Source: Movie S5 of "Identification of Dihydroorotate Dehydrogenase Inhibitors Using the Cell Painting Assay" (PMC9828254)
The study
The authors use image-based morphological profiling to look for small molecules that affect pyrimidine synthesis in cells, then follow growth of cultured human cells given candidate compounds, with or without added nucleotide precursors such as uridine.

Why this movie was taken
It belongs to a set of HCT116 (human colorectal cancer) growth recordings with DMSO, brequinar, compound 2 or compound 7, each with or without 100 µM uridine. This one should be 10 µM compound 2 without uridine. Cells were seeded at 2,000 per well in 96-well plates, left overnight, then treated. Single panel, label-free greyscale IncuCyte images with no fluorescent marker; the area covered by cells (confluence) is the growth measure. Field 1.70 x 1.27 mm, scale bar 300 µm. The printed clock runs from day 0, 0:00 to day 3, 1:00.

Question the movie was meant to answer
How do cell coverage and appearance change over about three days under this treatment?

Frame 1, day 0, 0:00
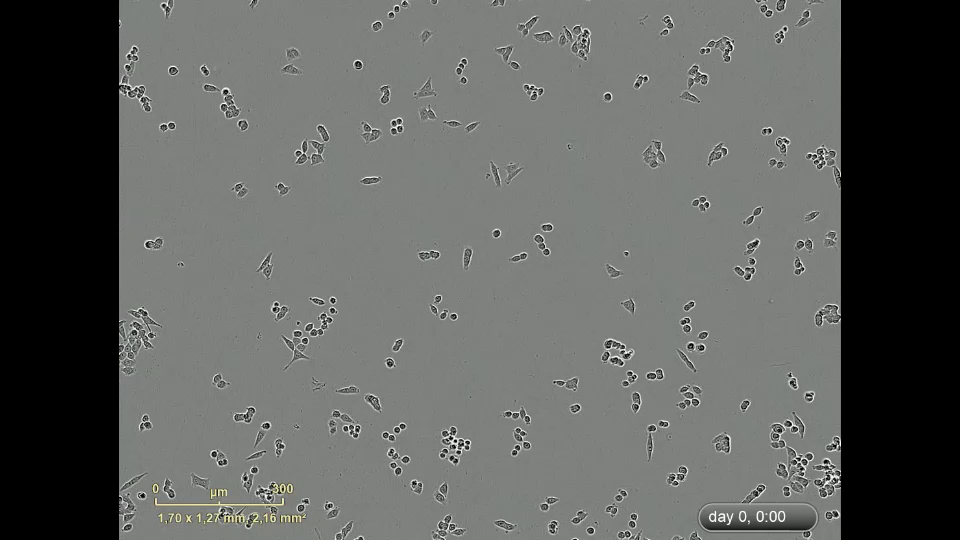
HCT116 cells are adherent colorectal cancer epithelial cells that normally spread on plastic, divide roughly once a day and build tight colonies that merge into a sheet. Each division requires pyrimidine nucleotides for DNA, RNA, and the UDP- and CDP-linked precursors of glycans and membrane lipids. Cells make these de novo, with dihydroorotate dehydrogenase (DHODH) in the inner mitochondrial membrane oxidising dihydroorotate to orotate and passing the electrons to ubiquinone, or salvage them from outside uridine. If this is the compound 2 well without uridine, as inferred, the experiment asks whether cells largely dependent on synthesis can keep expanding. From work on other DHODH inhibitors, one would expect existing pools to support some growth before S phase stalls.

At the start, the population is sparse and far from limited by space: single cells, pairs and small clusters occupy only a small part of the surface. Many cells are still compact and round with bright, refractile rims, while others have flattened into spindles or polygons, so attachment and spreading are probably incomplete after the overnight culture. Some round cells or touching pairs could be in or just past mitosis, but one frame cannot separate these from poorly spread neighbours. No drug effect can be read yet; this is the baseline.

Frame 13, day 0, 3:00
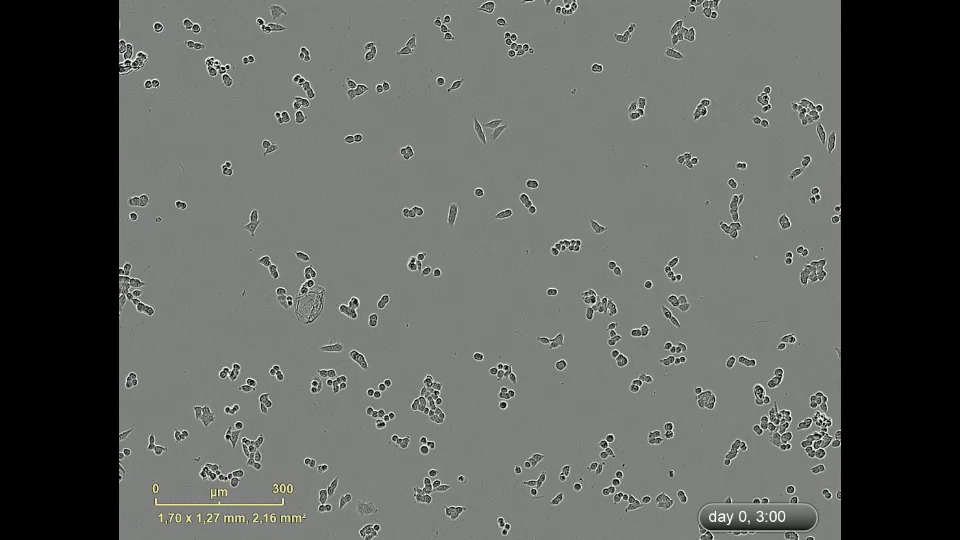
The cells are reorganising more than expanding: neighbours draw together into tighter clusters while several spread cells retract. An open ring of cells closes into a compact group, a loose patch of round cells packs together, and a star-shaped cell and a long spindle lose their extended shapes. HCT116 cells are known to make E-cadherin junctions, so adhesion plus local crawling probably drives this. Retraction may reflect handling or the medium change at dosing; three hours seems early for pyrimidine depletion to reshape cells.

A triangular cell gives way to a touching pair, and one spindle becomes two cells in line. Both fit division, but a neighbour moving in could look similar. Coverage has not clearly risen, and the field has shifted, so edge cells cannot be compared. The earlier idea that round cells were still completing attachment is weakened, because no general spreading follows.

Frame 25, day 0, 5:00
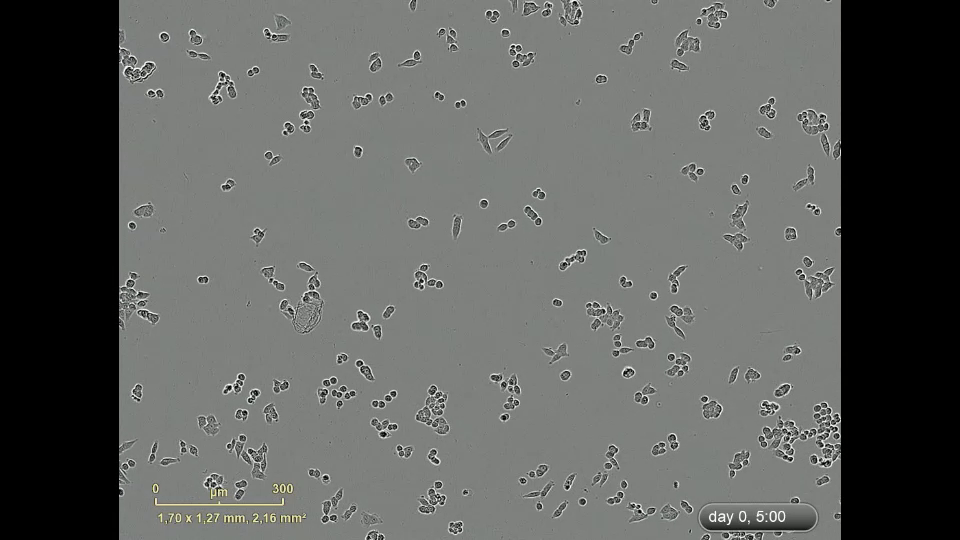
The cells keep remodelling, but the trend toward compaction is no longer uniform: several groups now spread while others tighten. Toward the right edge, a compact island progressively extends pointed protrusions, and a nearby short chain first bunches up, then flattens into a polygonal patch. Over the same two hours another small group rounds into a tight, refractile ball, and the crowded lower-right mass loosens into strings of round cells. Actin-driven protrusion competing with cell-cell adhesion and cortical tension probably explains these opposite outcomes; the earlier retraction is better read as part of reversible shape cycling than as a lasting response.

Division probably continues: one elongated cell near the centre becomes two round cells in line, and a spindle left of centre rounds into a compact pair within an hour, a plausible mitotic timescale, although retraction could mimic it. Coverage still changes little. Continued division at this stage would fit existing nucleotide pools, but it cannot show whether DHODH is inhibited.

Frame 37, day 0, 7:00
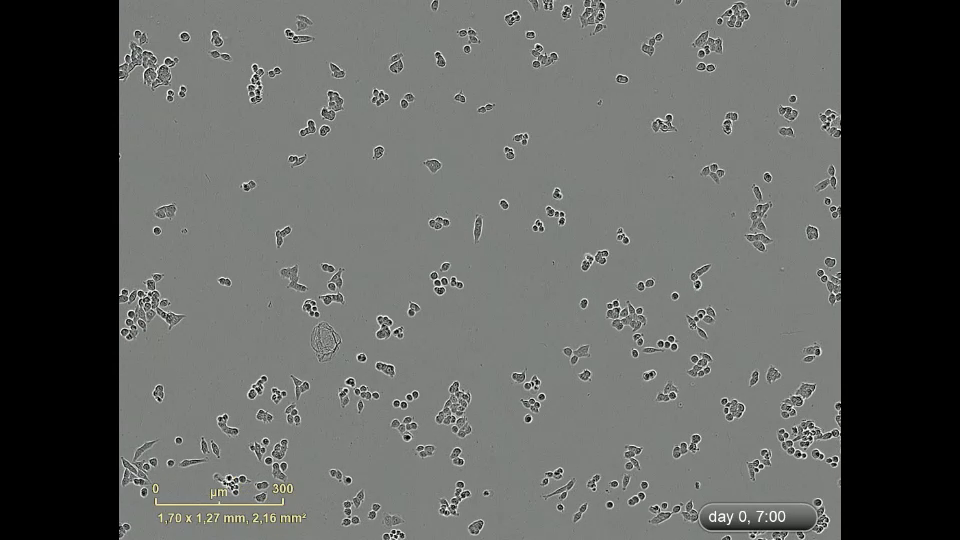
Cell number now appears to rise ahead of area, because several spread cells give way to more, smaller, rounder bodies. Above the field's centre, a trio of spread spindles first becomes one spindle beside two round cells, then five or so compact cells. Right of centre, a crescent-shaped cell becomes a separated round pair within an hour, with a third body beside it by the end. A bright, rounded cell below them resolves into a touching pair. Together these sequences strengthen the case for continuing division, although hourly sampling misses the metaphase-to-cytokinesis steps, and retraction of overlapping cells could add apparent bodies.

Daughters that have not respread occupy little surface, so coverage probably underreports these divisions. Adhesion remains reversible: toward the lower right, a compact rosette loosens into separate round cells, while a nearby rounded pair flattens and joins its neighbours. Proliferation therefore shows no clear arrest yet, which early DHODH inhibition could still allow while nucleotide pools last.

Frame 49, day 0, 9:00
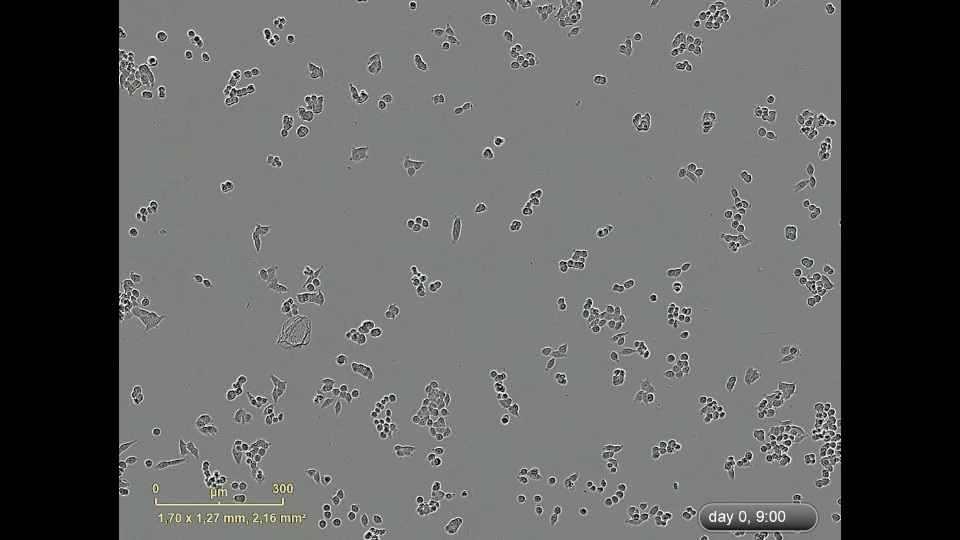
The colonies are growing by two routes at once: cells probably divide, while separate groups join through adhesion. In the right half, a group of roughly five spread or spindle-shaped cells breaks into strings of round bodies within an hour, then packs into a rosette of about nine, with another cell just below. Division, retraction that exposes overlapping cells, or both could produce this. A clearer division candidate lies below and to its left, where a refractile pair becomes about four small cells, which then draw together into a tight block. Lower left of centre, by contrast, a short row of round cells joins the group beneath it, enlarging a colony without requiring any division.

Many candidate daughters remain round, so area still lags behind apparent cell number. The dense mass along the right edge partly enters as the field shifts and cannot count as growth. Continued proliferation is compatible with remaining pyrimidine pools; no drug-specific arrest is visible.

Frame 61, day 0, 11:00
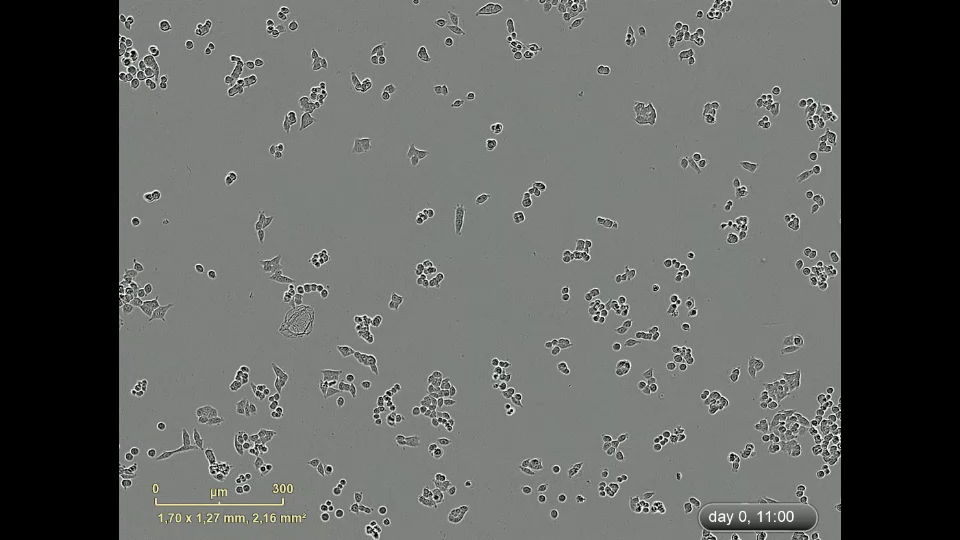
Adhesion and spreading now begin to favour the largest colony, while small groups keep cycling through shapes. In the dense lower-right mass, strings of round cells flatten over two hours into a broad patch whose inner boundaries fade, with round cells left mainly at its rim. A nearby loose cluster also tightens under one smoother outline. Maturing cell-cell junctions and actin-driven spreading probably cause both, so some of the lag between apparent cell number and area is being recovered.

The rosette of about nine noted earlier splits into two columns within an hour, so its packing was transient rather than a stable colony. A compact four-lobed group farther right flattens into a polygon, then returns to round cells.

Division probably continues: just above that rosette, a bright round cell becomes a touching pair within an hour, and by 11:00 a chain of about six cells lies there, some perhaps arriving by crawling. No arrest is evident, so pyrimidine supply is apparently not yet limiting.

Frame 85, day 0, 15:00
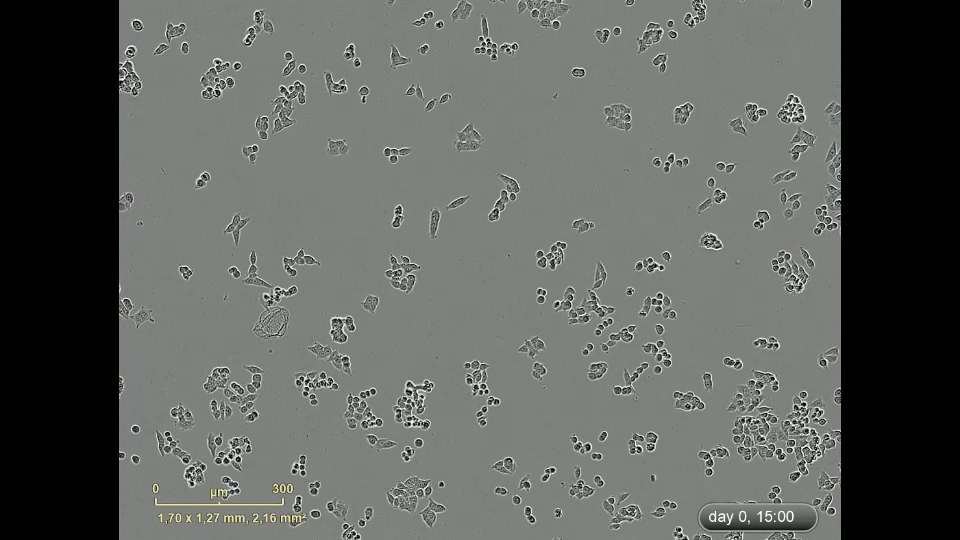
The cells are now consolidating into larger groups, with some spreading that lasts. Above the field's centre, two small round groups join within an hour, then flatten into a polygonal island that persists to 15:00. A cluster near the bottom centre also flattens into a broader patch. Crawling, adhesion and actin-driven spreading probably add area here without needing division.

In the lower-right mass, the upper polygonal group extends cells toward the patch below, and the gap between them narrows. That patch regains distinct round bodies after 12:00, so my reading of lasting junction maturation was premature. Farther up the right side, a loose string collapses within an hour into a tight refractile clump that stays compact.

Division remains likely: left of and above the mass, a polygonal patch becomes three round cells, and a flattened pair becomes a row of about five, although retraction could expose overlapping cells. There is still no sign of arrest, but this cannot tell us how far DHODH is inhibited.

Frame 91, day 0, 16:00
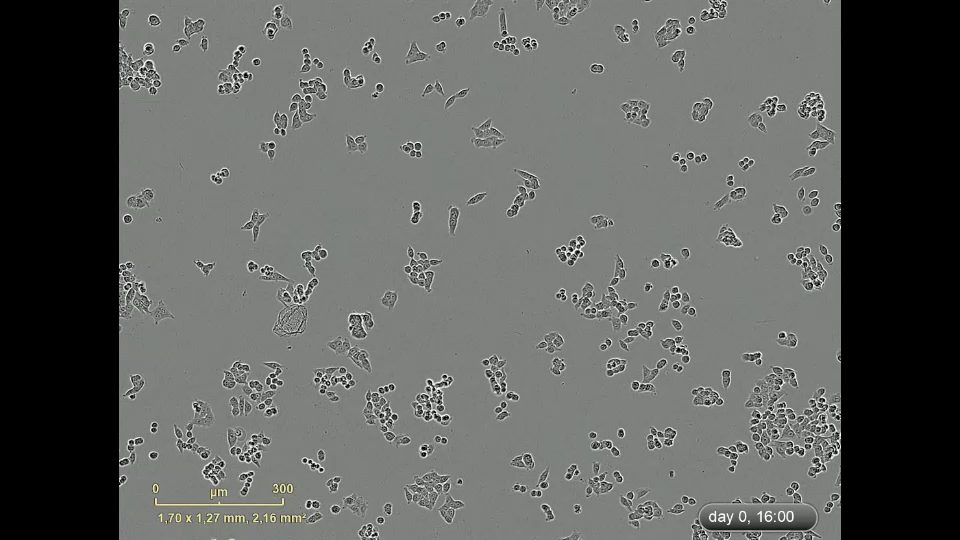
Shape cycling swings toward spreading in several small groups, and the cells of the lower-right mass link up. The mass's upper polygonal group now touches the patch below, closing the gap that was narrowing earlier, while an interior cell spreads into a broad triangle. Actin-driven protrusion followed by cell-cell adhesion probably explains this.

Above the mass, a row of about five round cells becomes a flattened patch with one round cell on its rim, and a nearby string condenses into a triangular patch plus an oval cell. Such rows can therefore vanish as quickly as they form, so I should not have counted a new row as strong evidence of division. The tight clump farther up also begins to flatten along one side, so its compaction was not lasting.

One cleaner division candidate remains: a lone round cell left of the mass becomes two smaller touching cells. Proliferation thus probably continues, without revealing whether pyrimidine pools are falling.

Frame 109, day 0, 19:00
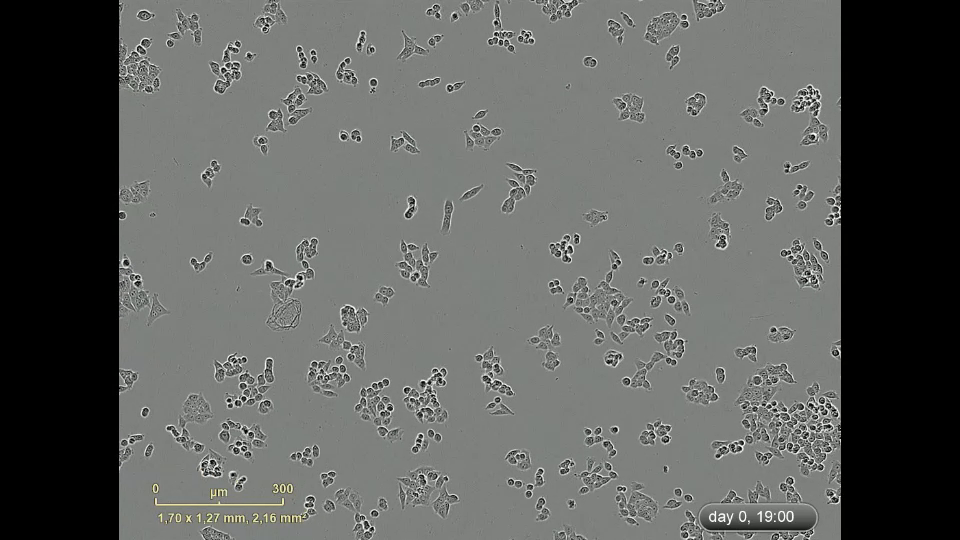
The cells now convert loose aggregates into small epithelial sheets, and in the larger groups this spreading is steadier than the earlier shape cycling. Right of centre, strings of round and pointed cells flatten hour by hour into a broad polygonal patch, while the lower-right mass fills an internal gap. The formerly tight clump farther up keeps spreading from one end, leaving bright, rounded cells at the other. Protruding cells probably gain footing on the plastic and tension-bearing junctions with neighbours, so larger groups hold their spread shape better. Isolated groups still vary: one four-lobed group contracts while a nearby one extends.

Much of the area gain is therefore probably spreading rather than new cells. Division remains plausible: in the upper left of centre, two pointed cells become a row of three that persists for two hours. Nearly a cell cycle in, no arrest is obvious, but S-phase-stalled cells can also enlarge and flatten, so this spreading cannot establish normal pyrimidine supply.

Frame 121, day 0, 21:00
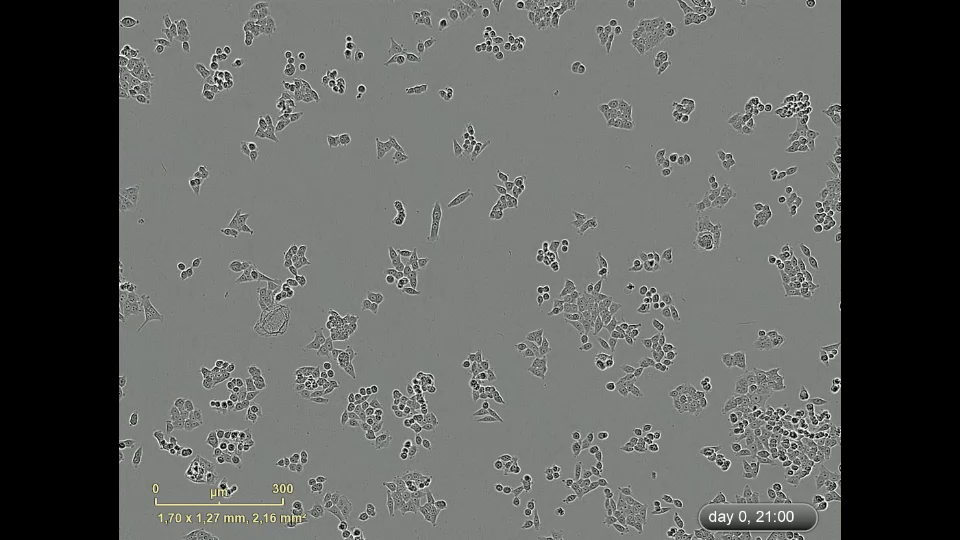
The larger colonies keep flattening into sheets, mainly at their free edges, while cells in small groups visibly divide. In the lower-right mass, the upper group spreads further and cells along the inner left flank become broad polygons with visible nuclei, while round cells remain crowded through the middle and right. The rosette just left of it becomes a near-continuous patch with one or two round bodies at its centre. Edge cells probably gain traction on open plastic, whereas crowded or mitotic cells stay rounded. The clump farther up is less simple: its bright cells gather into a compact ball beside the spread cells, so contraction and spreading coexist within one colony.

Two isolated islands above the centre give the best division evidence so far. In the more compact one, two small, touching round cells appear at the lower edge at 20:00 and lie flat among their neighbours by 21:00, as daughters would. The looser one held about eight cells at 18:00 and now shows a cluster of small round cells. A two-lobed oval beside the rosette also becomes a round pair and then about three bodies, a weaker case.

Right of centre, a small, dark, crenated body persists and may be a dying cell, but one example is no sign of toxicity. Proliferation shows no stall.

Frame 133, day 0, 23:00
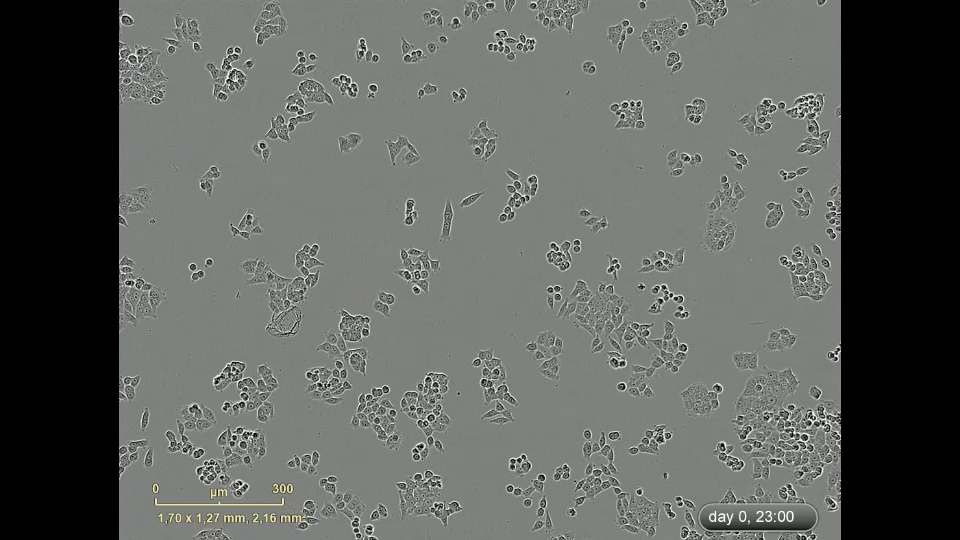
Cells in the larger groups keep converting packed, rounded bodies into flat epithelium. In the lower-right mass, round cells thin out through the lower half as polygonal neighbours with visible nuclei replace them, while a crowded band remains near the top. Farther up the right side, the compact ball beside spread cells flattens within an hour and by 23:00 forms part of a continuous patch. This shows its contraction was reversible; renewed protrusion and cell-cell adhesion probably drove it.

Rounding elsewhere has more than one meaning. Cells beside the crenated body retract into beads. In the compact isolated island above the centre, by contrast, a flat patch at 22:00 carries a row of round cells, some small and paired, along its upper and left edges at 23:00; several near-simultaneous divisions would explain this, since sister cells in a small clone tend to stay in step. At the lower edge of the bead group, a single round cell becomes a touching pair with another body beside it, a reasonable division candidate. The rosette-side "division" I noted at 21:00 now looks doubtful, because those bodies give way to one round cell.

The crenated body persists, without widespread death around it. About a day in, cells are evidently still dividing, which cannot show how far pyrimidine pools have fallen.

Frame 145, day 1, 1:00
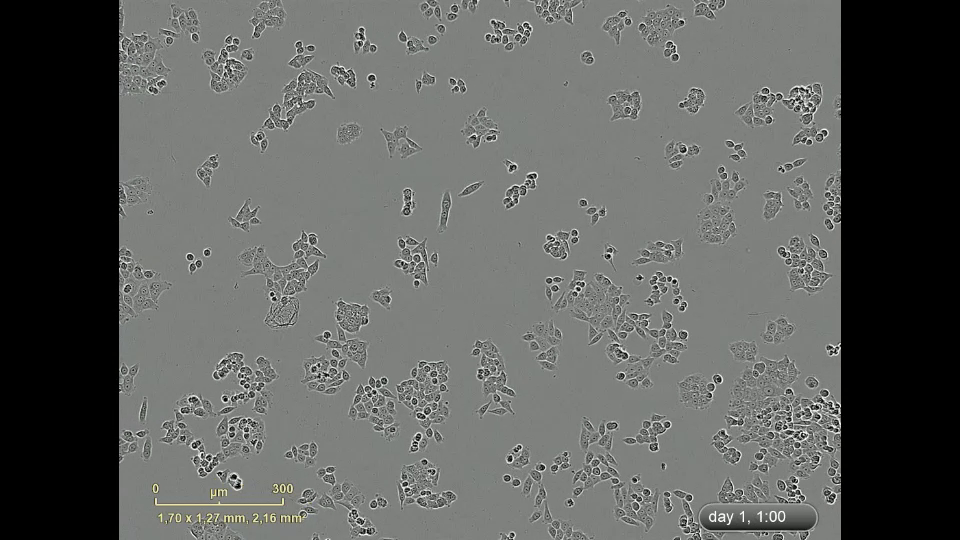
The cells continue to trade packed, rounded shapes for flat, joined epithelium, now clearly in small colonies too. Near the upper left, a cluster and the string below it link within an hour into one continuous group, while the bright, piled cells of its left neighbour flatten into a patch. A group in the upper right likewise spreads its round upper row into a more uniform island. Renewed protrusion and cell-cell adhesion probably drive these changes, so area can rise without new cells.

Contraction still competes: the bottom-centre sheet partly retracts around a gap within an hour, and a loose string near the centre condenses. In the lower-right mass, round cells stay numerous through the middle, so the thinning noted at 23:00 has not continued steadily. A cell at the edge of its flat upper group now stands out as round, possibly entering mitosis, but shows no daughters yet.

The crenated body persists without widespread death. No clear arrest is visible, though spreading may mask slower cell production.

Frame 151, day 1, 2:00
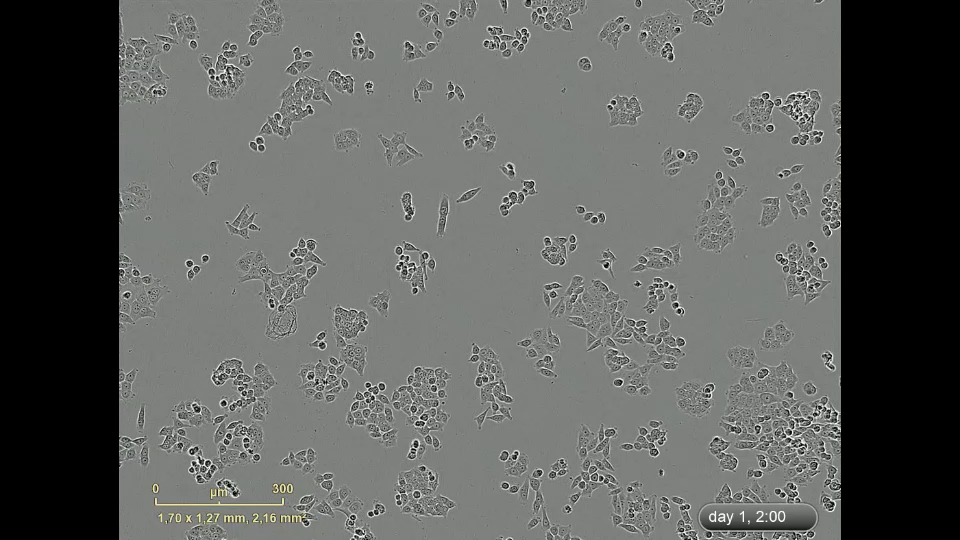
The colonies keep exchanging flat and rounded states, and the best division candidate advances. At the edge of the lower-right mass's flat upper group, the round cell noted last time is now a bright oval with a waist. Flat an hour before it rounded, it has gone from rounding to a two-lobed shape within about two hours, the pace of a normal mitosis: cortical tension rises, adhesion to the plastic falls, and the cell pinches in two. The compact isolated island above the centre also shows a new pair of small, touching round cells at its edge, fitting fresh daughters.

In the mass, polygonal cells with visible nuclei extend farther into the crowded middle, while a cluster on the lower-left flank contracts into two compact balls. The round cells beside the neighbouring flat island also pack against its rim, probably through cell-cell adhesion. Smaller groups near the centre instead retract into beads, whereas the bottom-centre sheet partly flattens back across its gap, so that retraction was short-lived.

The crenated body persists without widespread death. Continued mitosis argues against arrest, but a few cells cannot establish the division rate or the state of pyrimidine pools.

